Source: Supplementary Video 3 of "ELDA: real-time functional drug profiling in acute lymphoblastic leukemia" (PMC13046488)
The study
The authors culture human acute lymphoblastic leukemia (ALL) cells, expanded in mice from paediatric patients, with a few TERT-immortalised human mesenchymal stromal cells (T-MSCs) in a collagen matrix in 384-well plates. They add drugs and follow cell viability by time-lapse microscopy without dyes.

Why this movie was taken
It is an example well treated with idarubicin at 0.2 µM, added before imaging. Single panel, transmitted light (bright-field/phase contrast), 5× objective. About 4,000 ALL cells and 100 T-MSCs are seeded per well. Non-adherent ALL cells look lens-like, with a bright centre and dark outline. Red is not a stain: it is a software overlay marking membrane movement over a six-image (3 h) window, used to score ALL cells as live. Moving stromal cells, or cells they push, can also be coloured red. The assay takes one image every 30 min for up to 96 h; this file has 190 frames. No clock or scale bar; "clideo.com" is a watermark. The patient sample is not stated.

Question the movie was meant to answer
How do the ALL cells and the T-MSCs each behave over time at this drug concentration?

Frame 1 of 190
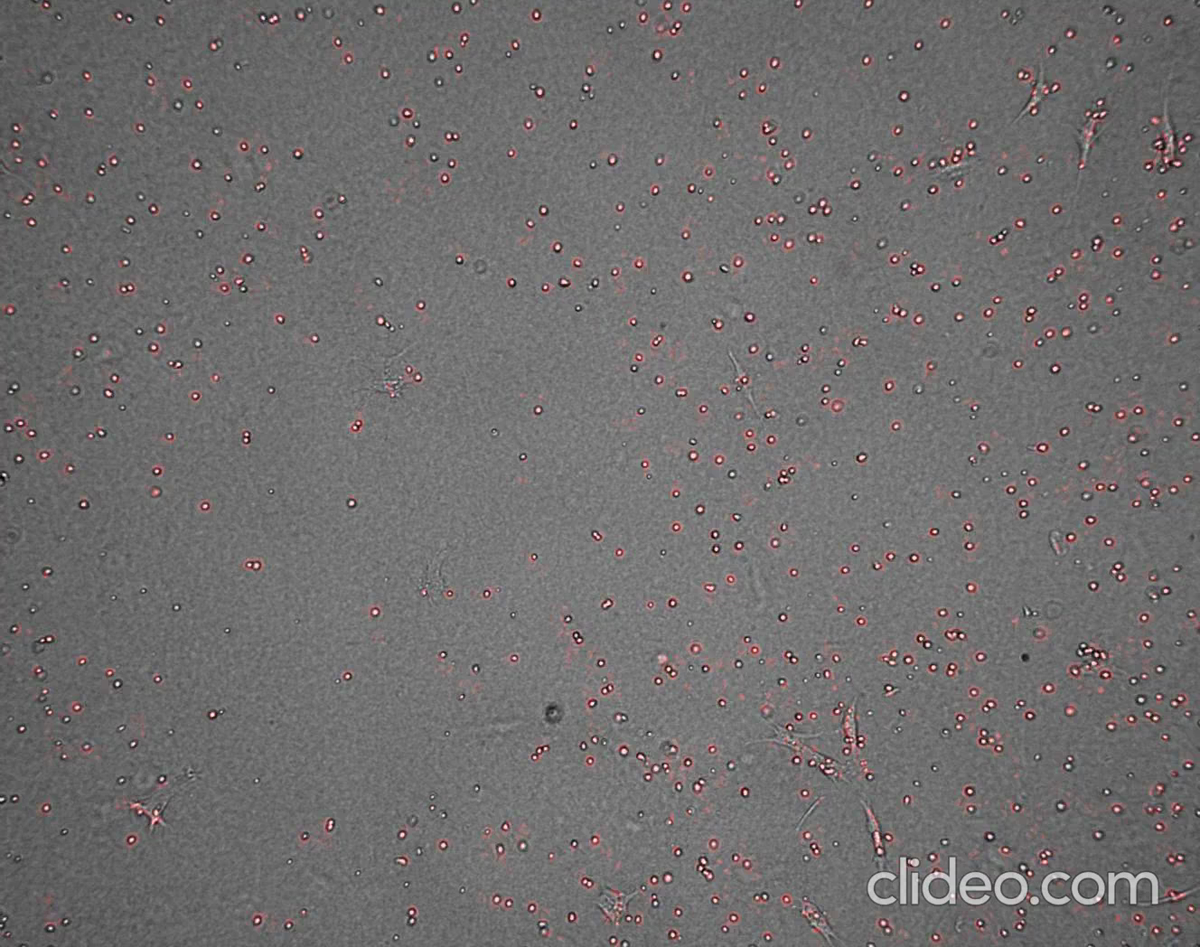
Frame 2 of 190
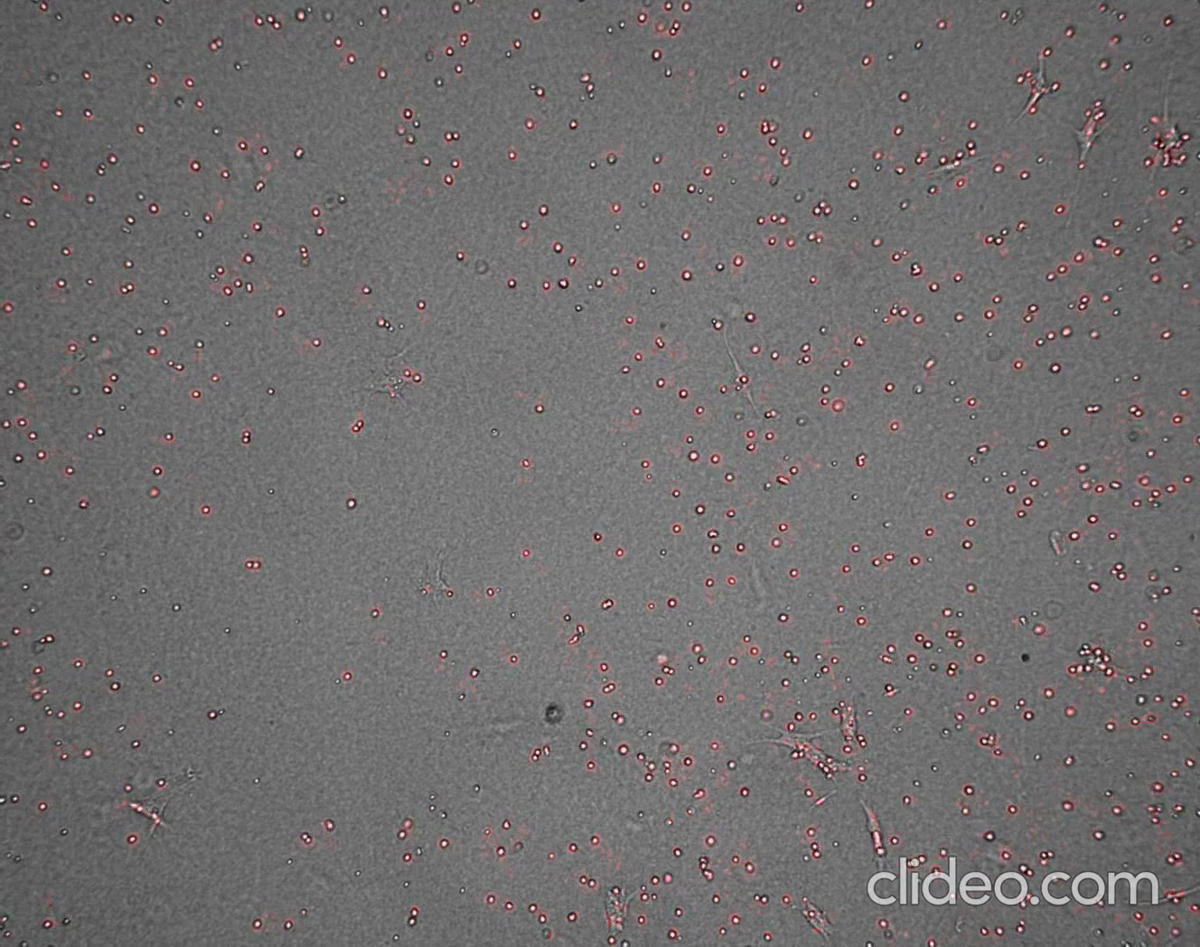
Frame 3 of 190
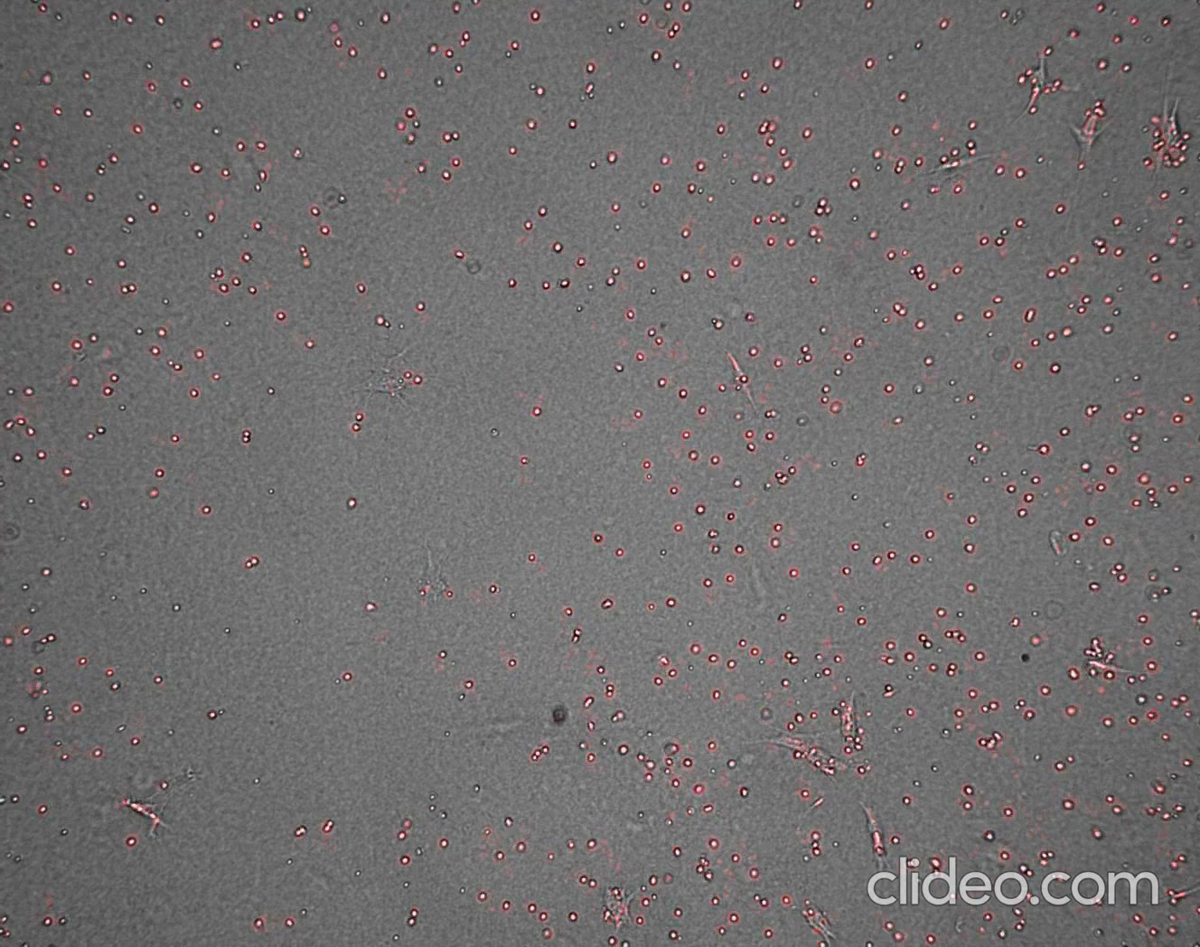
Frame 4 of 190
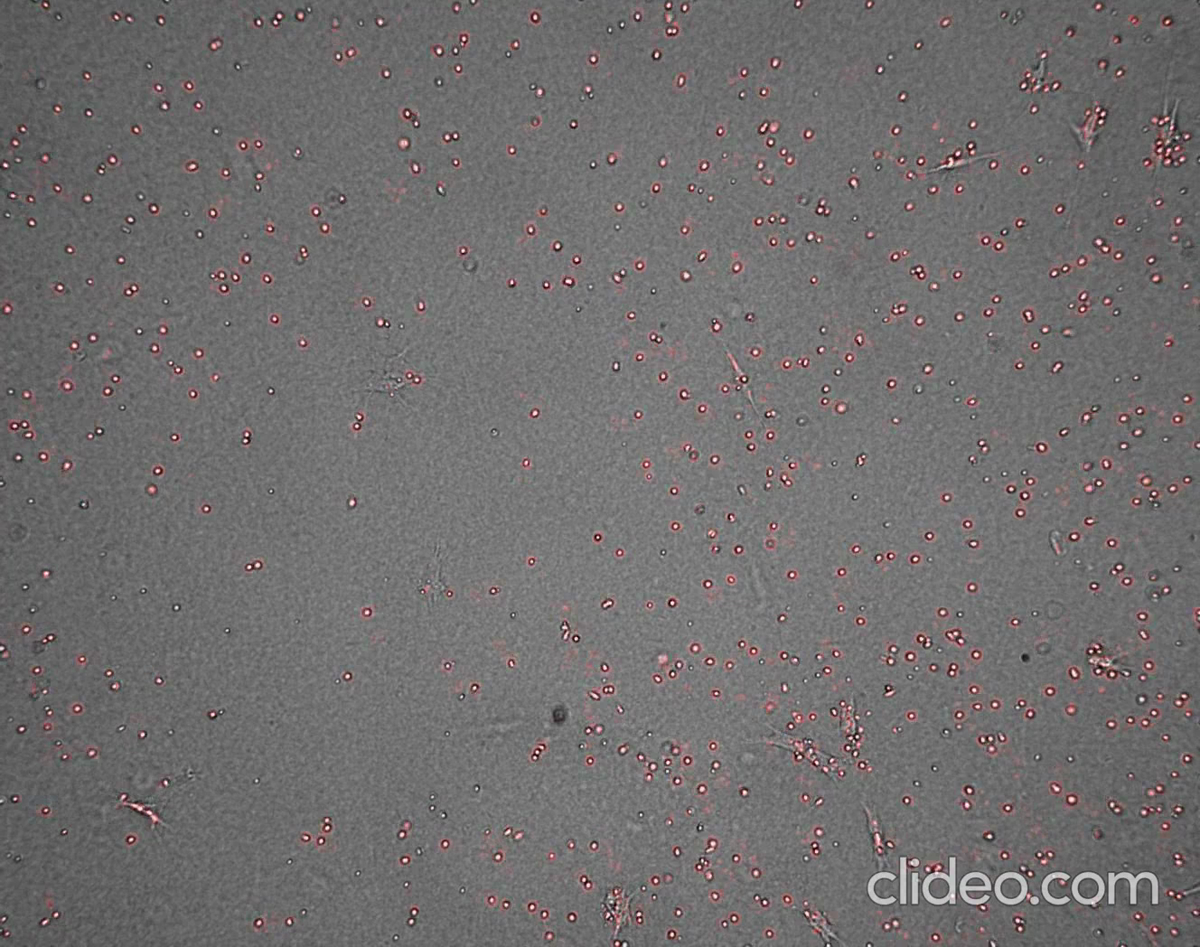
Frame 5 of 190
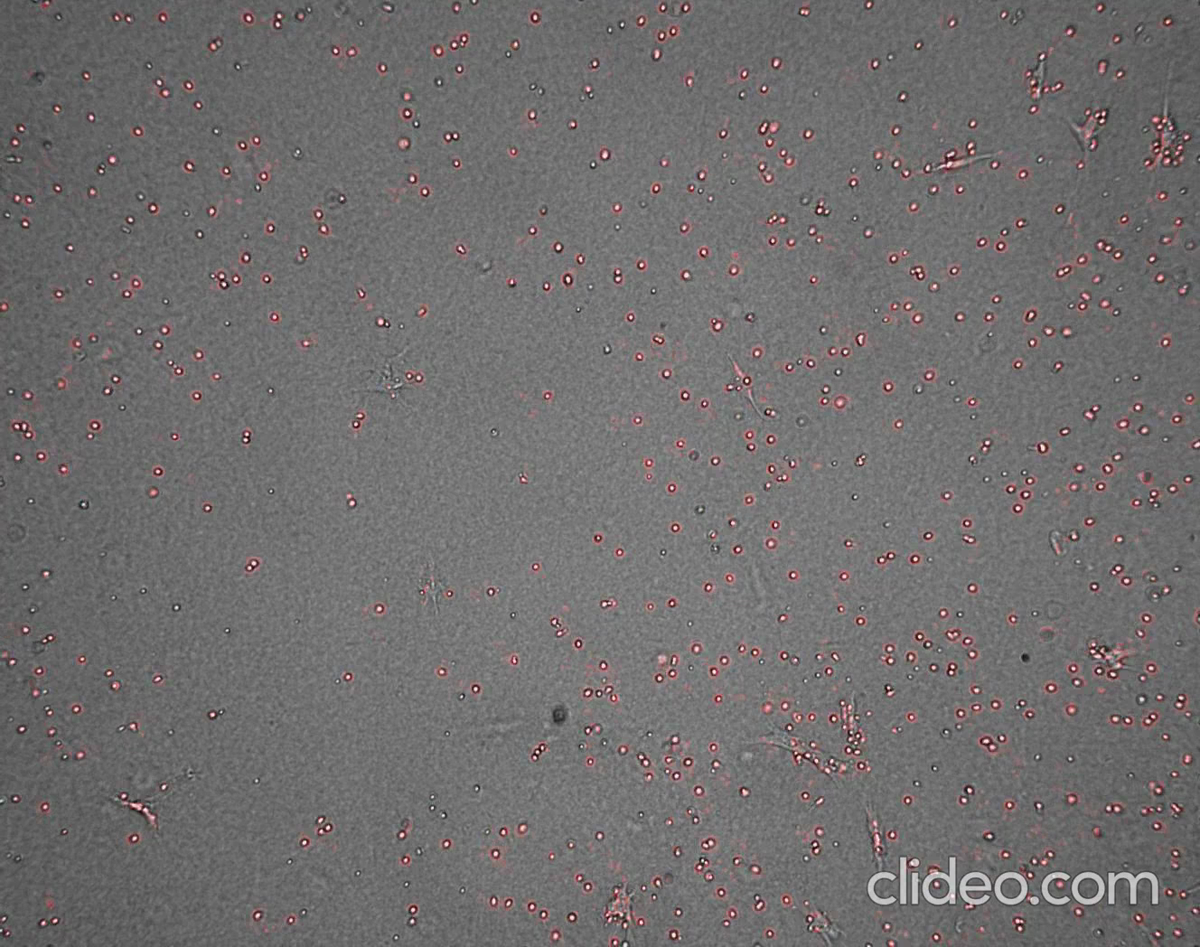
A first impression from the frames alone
No clear T-MSC division in about 94 h: idarubicin may spare stromal motility but stop stromal proliferation. Seen: T-MSCs crawl, contract, re-spread and sometimes collapse, but none of the sampled frames or notes shows a convincing rounding followed by two daughters. Known: TERT-immortalised stromal cells normally cycle, and topoisomerase II poisons can arrest cells at G2 without killing them. Inference: calling the stroma spared may hold for survival and migration but hide cytostasis or therapy-induced senescence. Low growth in collagen or low-nutrient medium could also explain it, and a fast division between sampled frames could be missed.

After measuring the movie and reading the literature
No support-cell division seen under idarubicin
In one idarubicin-treated well of a leukemia drug test, none of about 13 visible support cells was seen to divide in about four days although most kept crawling, while at least ten divisions were seen in two other wells whose treatments are not stated.

What is missing comes first. No vehicle well from the same plate, second idarubicin well, marker stain or washout is available, so the cause of what follows cannot be tested here.

The assay grows leukemia cells with a few stromal cells (T-MSCs) and calls idarubicin non-cytotoxic to that stroma. The first reader saw no stromal division in sampled frames. Across all 190 frames I also found none: 0 divisions among about 13 T-MSCs over about 94 h. The observation is confirmed for this one field.

The zero needs a case where division can be seen. In Video 2 a T-MSC repeatedly rounds into a bright ball for about 0.5-2 h, splits, and two daughters crawl apart: seven clear cases, one cut by the edge, and one probable. Video 1 has three clear, one probable and three uncertain. The detector in a check listed nine of those ten clear divisions and no division in the idarubicin movie. Other detectors did worse. The template search in particular scored nothing above threshold in Video 1 either, so it adds little.

The interpretation is only partly supported. Including probable events, 2.6 to 4.7 divisions were expected, with pooled P about 0.04; with clear events only it is about 0.07, and against Video 1 alone about 0.14. Counts are by eye and unblinded. Treatments in Videos 1 and 2 are unstated, stromal density is lower here, and clear Video 1 divisions all fall after frame 90. At least two idarubicin-treated T-MSCs collapsed into static remnants, so the effect is not purely cytostatic. In Video 4, bortezomib collapses the stroma and no division is seen, so absence of division alone is not specific.

Lowered division due to idarubicin remains the likeliest reading, about 55%, mainly because related drugs do this. Daunorubicin at 0.1 µM reduces marrow MSC proliferation for at least a week after removal, though viability also falls (PMC5774172). Doxorubicin arrests adipose MSCs (PMC12608000). What is left as new is one live-imaging instance with idarubicin in a leukemia co-culture. Mechanism and senescence are untested.

The source text searched, supplement text, and Figures 1 and 3 report nothing on stromal division. Figures 2 and 4-7 were not opened because the call limit was reached; their captions concern leukemia cells or mice.

The next step is to count T-MSC divisions in vehicle and idarubicin wells of the same plate, which the authors have already filmed.

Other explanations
Chance or well-to-well difference (plate, sample, passage, lower T-MSC density), about 30%. For: single well, pooled P about 0.04-0.07, fewer T-MSCs here. Against: at least 7 divisions in Video 2. A matched vehicle well is missing.
Missed divisions (edge, watermark, out of focus, detector), about 8%. For: each detector missed some known events. Against: a check recovered 9 of 10 clear divisions elsewhere and found none here.
Slow growth in collagen or AIM-V medium, about 7%. Against: divisions in Videos 1 and 2. It is inferred, not stated, that those wells had the same medium.
General toxicity, overlapping with the preferred reading: at least 2 T-MSCs collapsed and others became compact. Baseline loss without drug is unknown. Video 4 shows that absence of division alone does not indicate cytostasis.

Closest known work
Nearest opened: PMC5774172, human bone-marrow MSCs with daunorubicin 0.1 µM for 48 h; reduced proliferation still present 7 days after removal, partly reversible, viability 45.8%. Same: anthracycline, similar concentration, marrow MSCs, less proliferation. Differs: daunorubicin, primary cells, no collagen or live imaging, endpoint counts. Left as new: only a single-well live-imaging instance with idarubicin and TERT-immortalised MSCs in leukemia co-culture.
PMC12608000 (opened): doxorubicin 500 nM causes arrest, SA-βGal and SASP in adipose MSCs; different tissue and drug.
PMC9605485 (not opened, abstract only): doxorubicin-induced senescence in adipose stromal cells.
PMC8619969 (not opened, abstract only): hydroxyurea arrests marrow MSCs without loss of viability; different drug class.

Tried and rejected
Strict bright-blob detector failed its positive control (2 events in Video 2); a run returned no output; a broad transient ranking gave thousands of hits; a check found nothing in Video 1, where divisions are visible. Template threshold of 0.75 also finds nothing in Video 1, so 0 above 0.75 in the main movie is not evidence by itself. Rejected main candidates: f82, f113, f119, f134, f186 (contraction or collapse); blobs at f4, f16, f43 (leukemia-size or out of focus) and drifting pale blobs at f138, f155. Not counted in Video 2: f105, f136, f141 (x534,y622), f177, f188. Video 4 roundings are lasting collapses. Senescence was rejected as a claim: nothing in these images tests it.

